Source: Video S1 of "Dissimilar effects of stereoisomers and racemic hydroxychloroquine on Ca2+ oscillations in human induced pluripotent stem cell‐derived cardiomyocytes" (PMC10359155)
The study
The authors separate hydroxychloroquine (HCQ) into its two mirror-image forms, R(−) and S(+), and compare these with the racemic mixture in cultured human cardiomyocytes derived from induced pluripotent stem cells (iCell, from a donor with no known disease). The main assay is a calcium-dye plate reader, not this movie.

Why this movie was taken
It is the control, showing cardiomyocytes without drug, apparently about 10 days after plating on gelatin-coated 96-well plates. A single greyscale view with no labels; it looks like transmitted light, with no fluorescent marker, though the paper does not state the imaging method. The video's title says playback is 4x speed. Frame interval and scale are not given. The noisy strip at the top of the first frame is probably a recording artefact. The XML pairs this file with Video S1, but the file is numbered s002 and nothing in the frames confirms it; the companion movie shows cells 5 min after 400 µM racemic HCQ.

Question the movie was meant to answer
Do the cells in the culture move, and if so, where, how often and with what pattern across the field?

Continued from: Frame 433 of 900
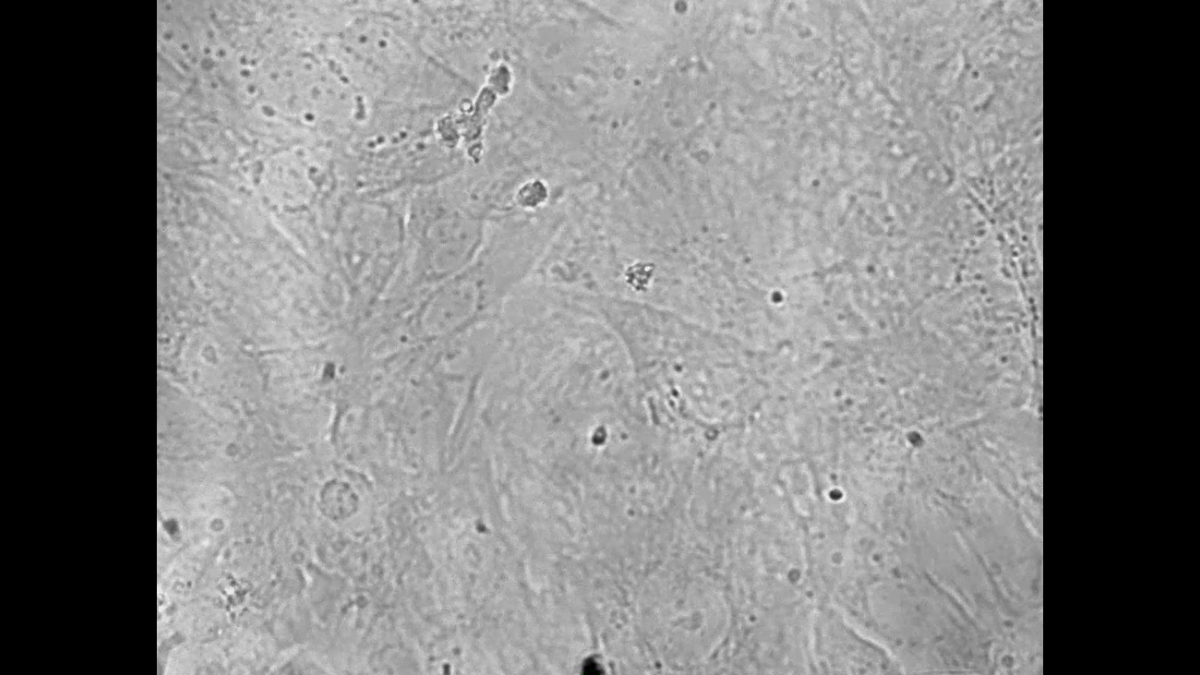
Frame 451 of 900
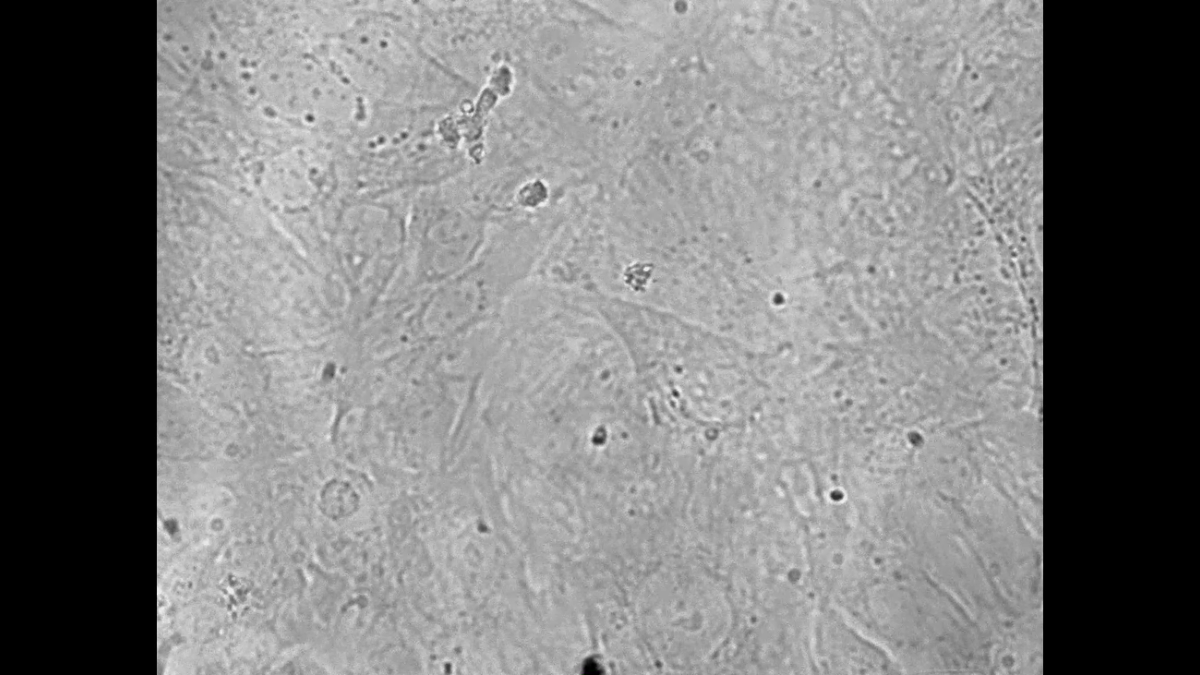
The cardiomyocytes carry one contraction through from start to finish. The sheet rises quickly at about frame 433, holds its shortened shape until about 439, lets go by 441 or so, and then rests to 451. The plateau before release fits the usual sequence, in which calcium stays high during the long action potential and force falls once SERCA and the exchanger win.

The rise is abrupt and nearly simultaneous: the granular cluster, the round nuclear outline, the granule-laden cell and the dark granule farther over all start within about two frames. The release is less uniform. As the cluster falls back, the compact dark granule swings crosswise, peaking near frame 441, and the granule-laden cell moves farthest at about the same time, after which both settle. Either some cells hold their tension longer than their neighbours, or stretched tissue rebounds when the first patches let go.

The rounded body and clump also give small tugs during the contraction, so the beat reaches them too.

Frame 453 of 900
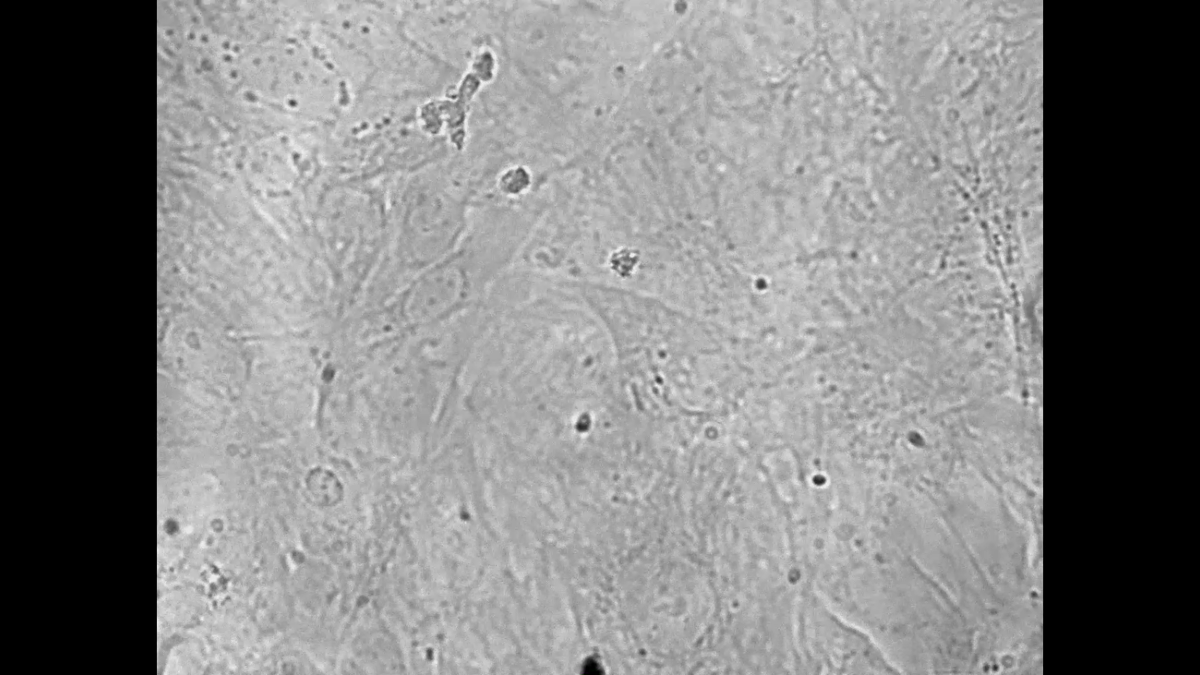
The recording has gone back to its start. Clump, rounded body, granules and nuclei jump together in one frame step, undoing the slow drift built up so far, while the dust-like marks stay put. The new frame matches frame 3 better than any other earlier frame. No beat or migration carries a whole sheet rigidly like this, and the cells themselves did nothing here.

The sheet now appears contracted, as it was at the opening: the granular cluster lies farther from the rounded body and nearer the compact dark granule. This is a return to the first recorded contraction and not the next beat after the diastole just seen, so an interval measured across this step would have no physiological meaning.

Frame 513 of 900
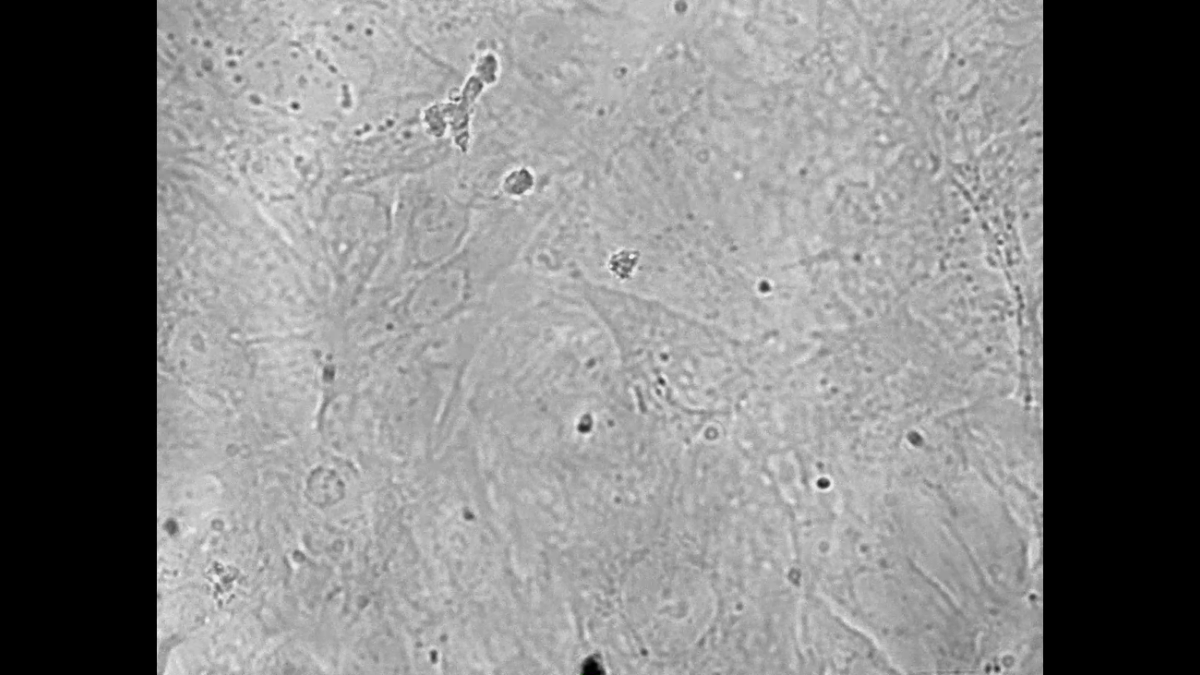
The same beats are shown again. The sheet relaxes from the opening contraction by about frame 456, contracts from 472 to 480 and from 495 to 502, and rests to 513, just as it did 450 frames earlier; frames, drift and beat times all correspond. These are therefore not new heartbeats, but they let the same events be read with more care.

Both contractions are full-sized and about 22 frames apart. The granular cluster, the round nuclear outline and the dark granule farther over start within about two frames of each other and pull in different directions, so several patches shorten together while the tissue between them is stretched. The cells spend about two thirds of each cycle at rest.

The compact dark granule moves one way as the second contraction starts and the other way near 503, as the cluster lets go. Its lag behind the cluster therefore belongs to the release phase of the beat and does not mean a late start.

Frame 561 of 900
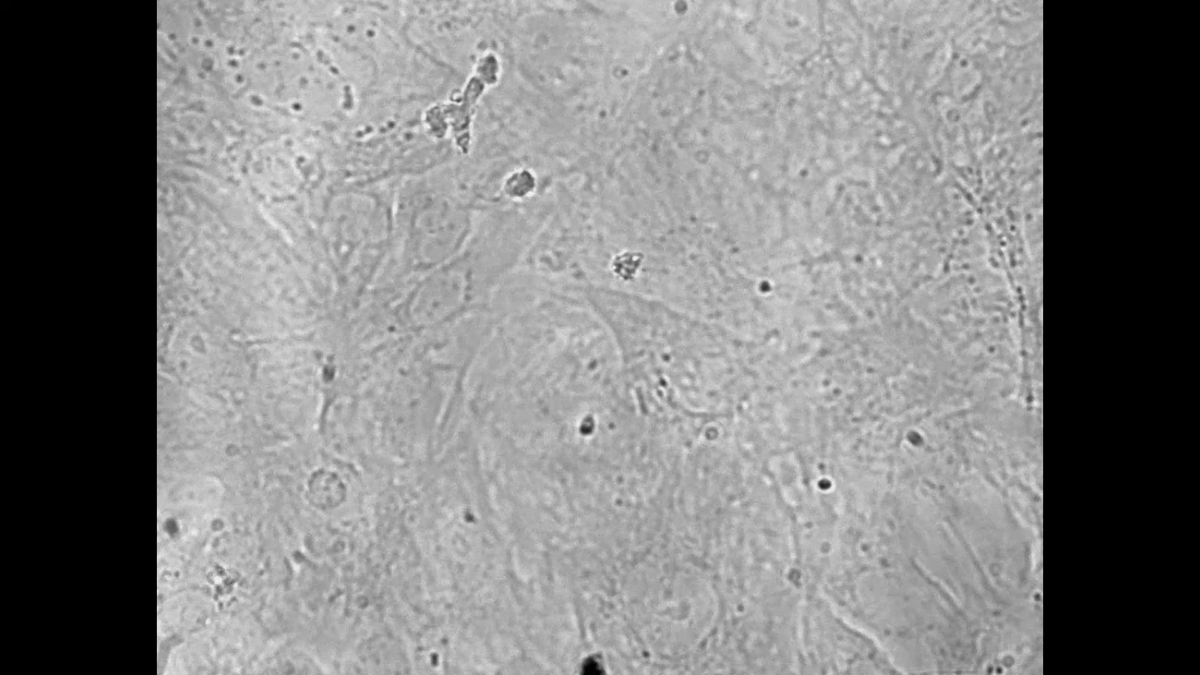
The replayed sheet contracts from about frame 517 to 522 and 539 to 546, and a third contraction is starting at 561. The intervals are about 22 to 23 frames, each pull of the granular cluster is the same size, and the spacing shows no extra beat in between. Constant size at a steady rate implies that the sarcoplasmic reticulum refills between beats.

The granule-laden cell near the edge of the field beats in its own right. Its movement starts with the cluster's, follows a different direction and is just as large, so it is not merely being dragged. The same is true of the round nuclear outline on the opposite side. Matching onsets that far apart, within about two frames, are best explained by an action potential passing rapidly between coupled cells.

These are the beats first seen near frames 66, 89 and 111, so their regularity confirms the earlier reading without adding independent evidence.

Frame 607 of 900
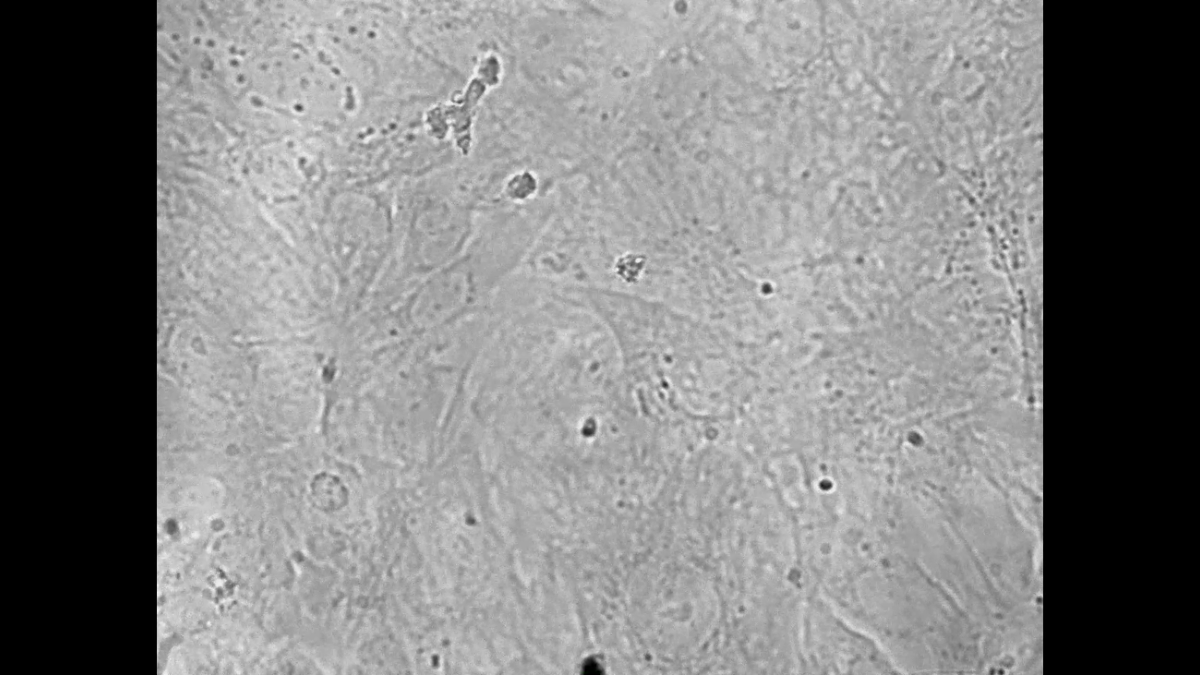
The replayed sheet completes the contraction begun at 561 by about frame 568, contracts again from 584 to 591, and is in a further contraction at 607 that began near 604. Intervals of about 23 and 20 frames show the small quickening already noted, shared by all patches, as expected if one pacemaker sets the time.

The compact dark granule shows the order of events well. It shifts one way as the cluster is pulled, swings crosswise the other way about 8 frames later as the cluster falls back, and then settles. Since the whole field starts together, the late swing reflects the way tension is released: cells near it may relax last, or the tissue may rebound. Different relaxation times between neighbours are plausible where calcium handling varies from cell to cell.

The round nuclear outline and the dark granule farther over and below move with every one of these contractions, and even the rounded body and clump give small tugs, so the rhythm belongs to the whole visible sheet. These are the beats first seen near 111, 134 and 154.

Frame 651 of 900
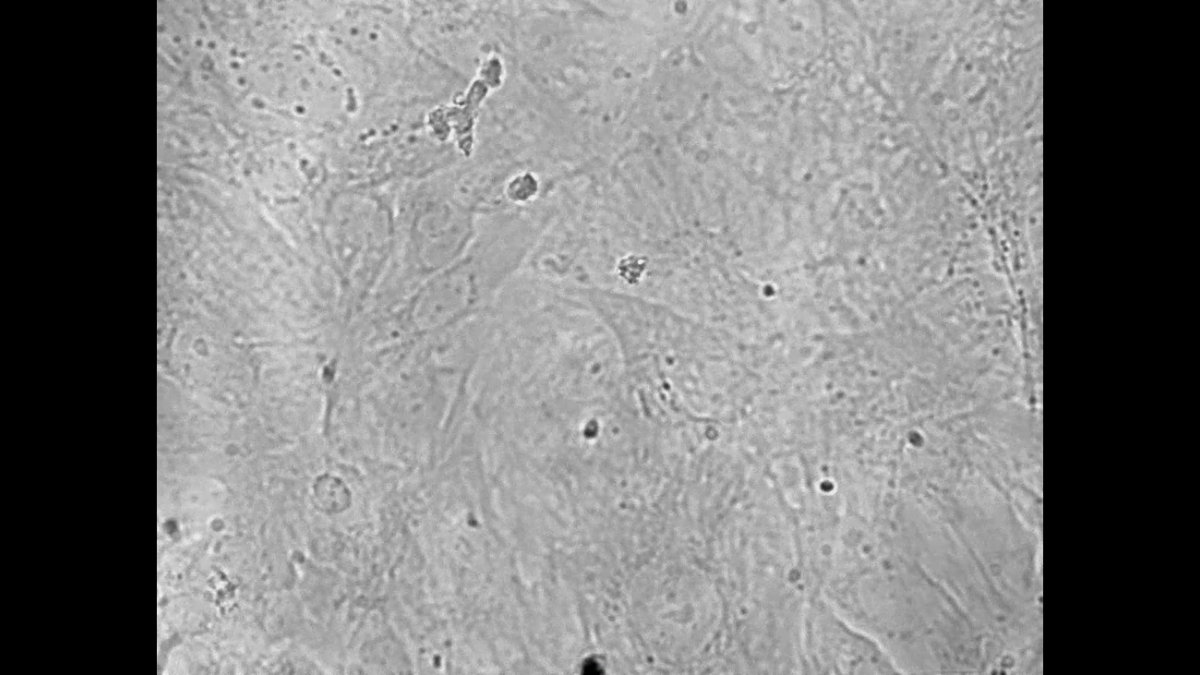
The replayed sheet relaxes by about frame 612, contracts from 625 to 630 and is contracted again at 651, in a beat that began near 646. The intervals, about 20 and 22 frames, and the equal size of the pulls show quick, complete recovery between beats. The 20-frame interval is the shortest so far, yet it brings no smaller contraction, so neither channel recovery nor calcium refilling limits the cells at this rate.

In the contracted state the sheet takes the same shape each time: the granular cluster nearer the compact dark granule, the round nuclear outline and the tissue below it pulled outward from the middle, and the dark granule farther over drawn toward the cluster. A fixed pattern means the same patches shorten in every beat. The patches between, which are stretched, may hold weaker or differently aligned cells.

The compact dark granule gives a strong crosswise swing near 631, as that contraction is released. These beats are the ones seen near 174 and 196.

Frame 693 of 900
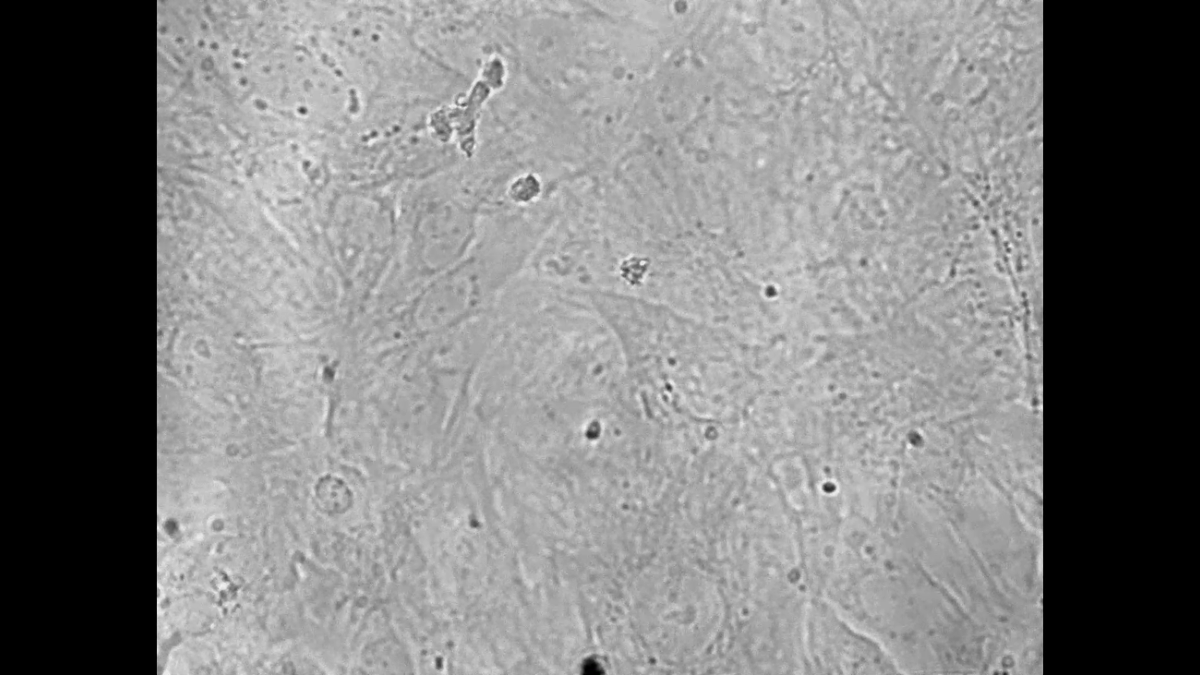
The replayed sheet relaxes by about frame 654, contracts from 670 to 678, and is contracted again at 693 in a beat that began near 690. The intervals are about 24 and 20 frames. The granular cluster's pulls are equal, and the dark granule farther over, the round nuclear outline and the granule-laden cell repeat the same wandering interval at the same moments, so a shared drive sets the timing.

The nuclear outlines become slightly crisper with each contraction and soften again at rest. Cells that shorten also thicken, lifting or squeezing their nuclei, which could do this; the beat-by-beat return argues against a lasting change of focus.

The compact dark granule swings crosswise as the contraction near 670 is released, and gave a smaller swing near 655 after the beat before. Since these are the beats seen near 220 and 240, the pull that looked modest in coarser views was a full contraction caught off its peak.

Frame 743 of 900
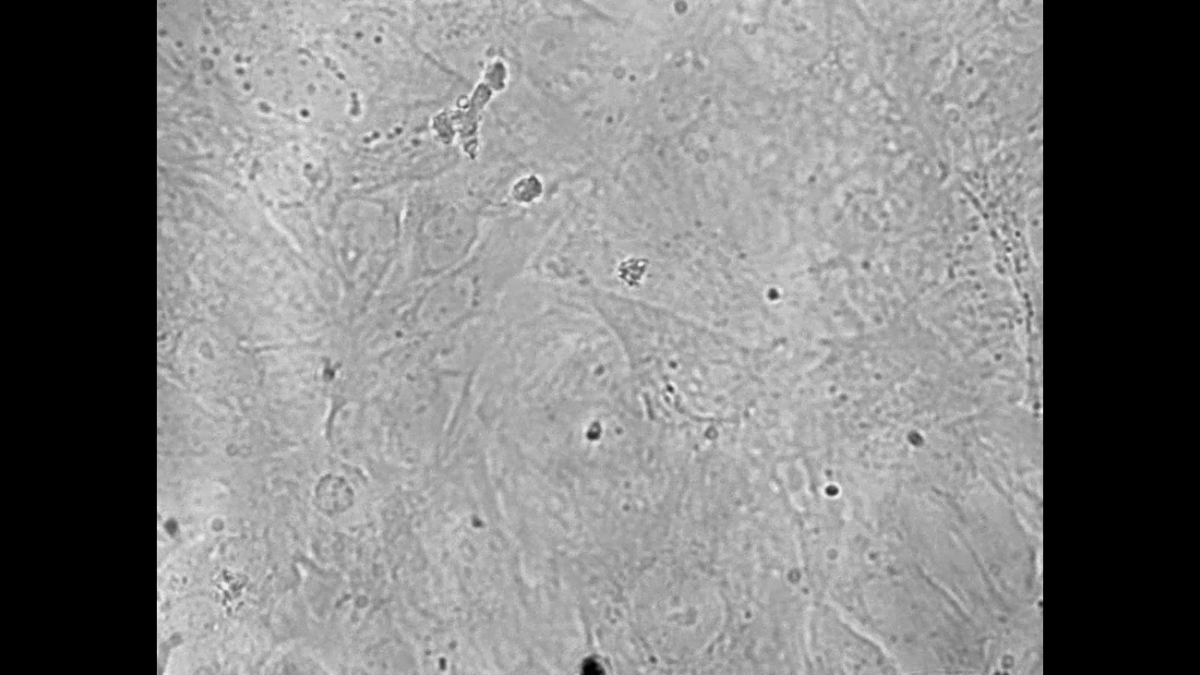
The replay returns to the pause. The sheet relaxes by about frame 697, stays still until about 722, contracts fully until 732 and is at rest at 743. The 32-frame gap between onsets is a genuine long interval: the granular cluster, the round nuclear outline and the dark granule farther over are all quiet throughout, and a contraction of about 8 frames could not have hidden there.

Because every patch is silent and every patch restarts together, the delay probably arose in the pacemaking cells and not in conduction to one region. Those cells may have depolarised more slowly or missed a calcium-triggered start. The gap is about one and a half cycles, which suggests a late beat that reset the rhythm and not one skipped beat within it.

The first contraction after the pause is no larger than others, so longer filling brought no visible gain in force. It is the event seen at 240 to 272, so the record holds one pause, not two.

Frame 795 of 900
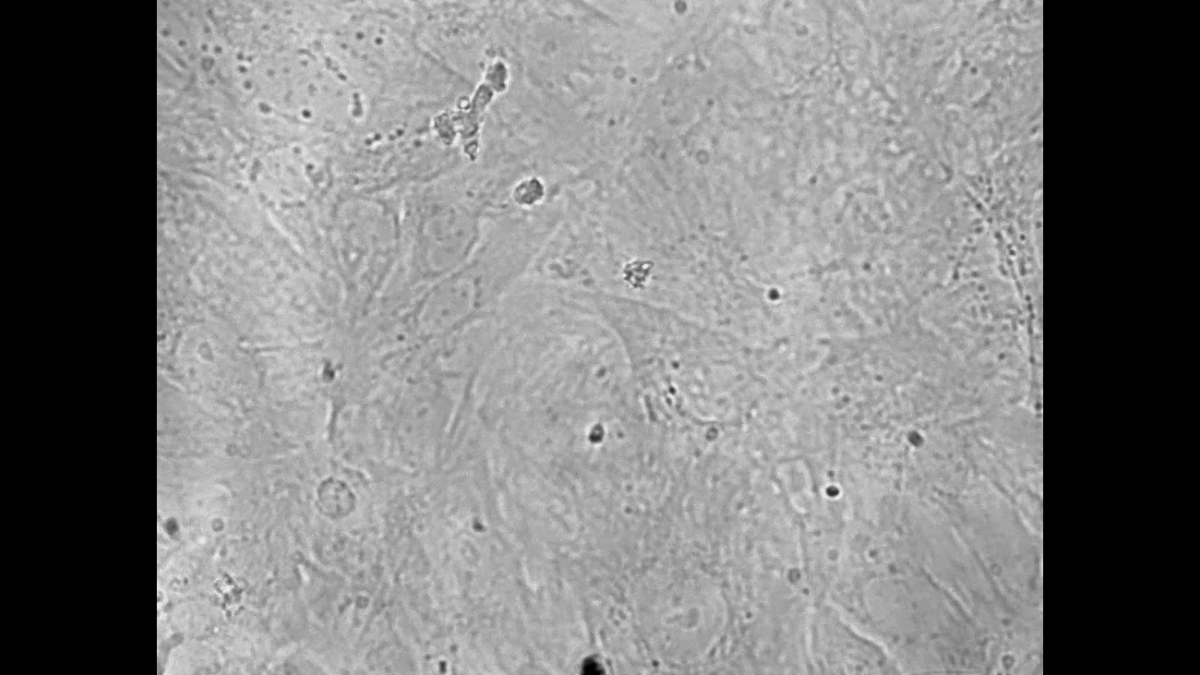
The replayed sheet has recovered its rhythm: contractions run from about frame 746 to 754 and 770 to 779, and another begins at 794, just before this view. The intervals are about 24 frames each, a touch slower than before the pause, so the cells did not answer the long rest with a burst of fast beats.

The compact dark granule reads the phase of each beat. It swings one way near 753 and 779, as contraction is being released, and the opposite way at 795, as a new one begins. Both swings occur in every beat here. The granular cluster, the round nuclear outline and the granule-laden cell start these contractions together.

Fine streaks between the cluster and the compact dark granule sharpen as the pull develops, consistent with fibres coming under tension where the sheet shortens most. These are the beats seen near 295, 320 and 344.

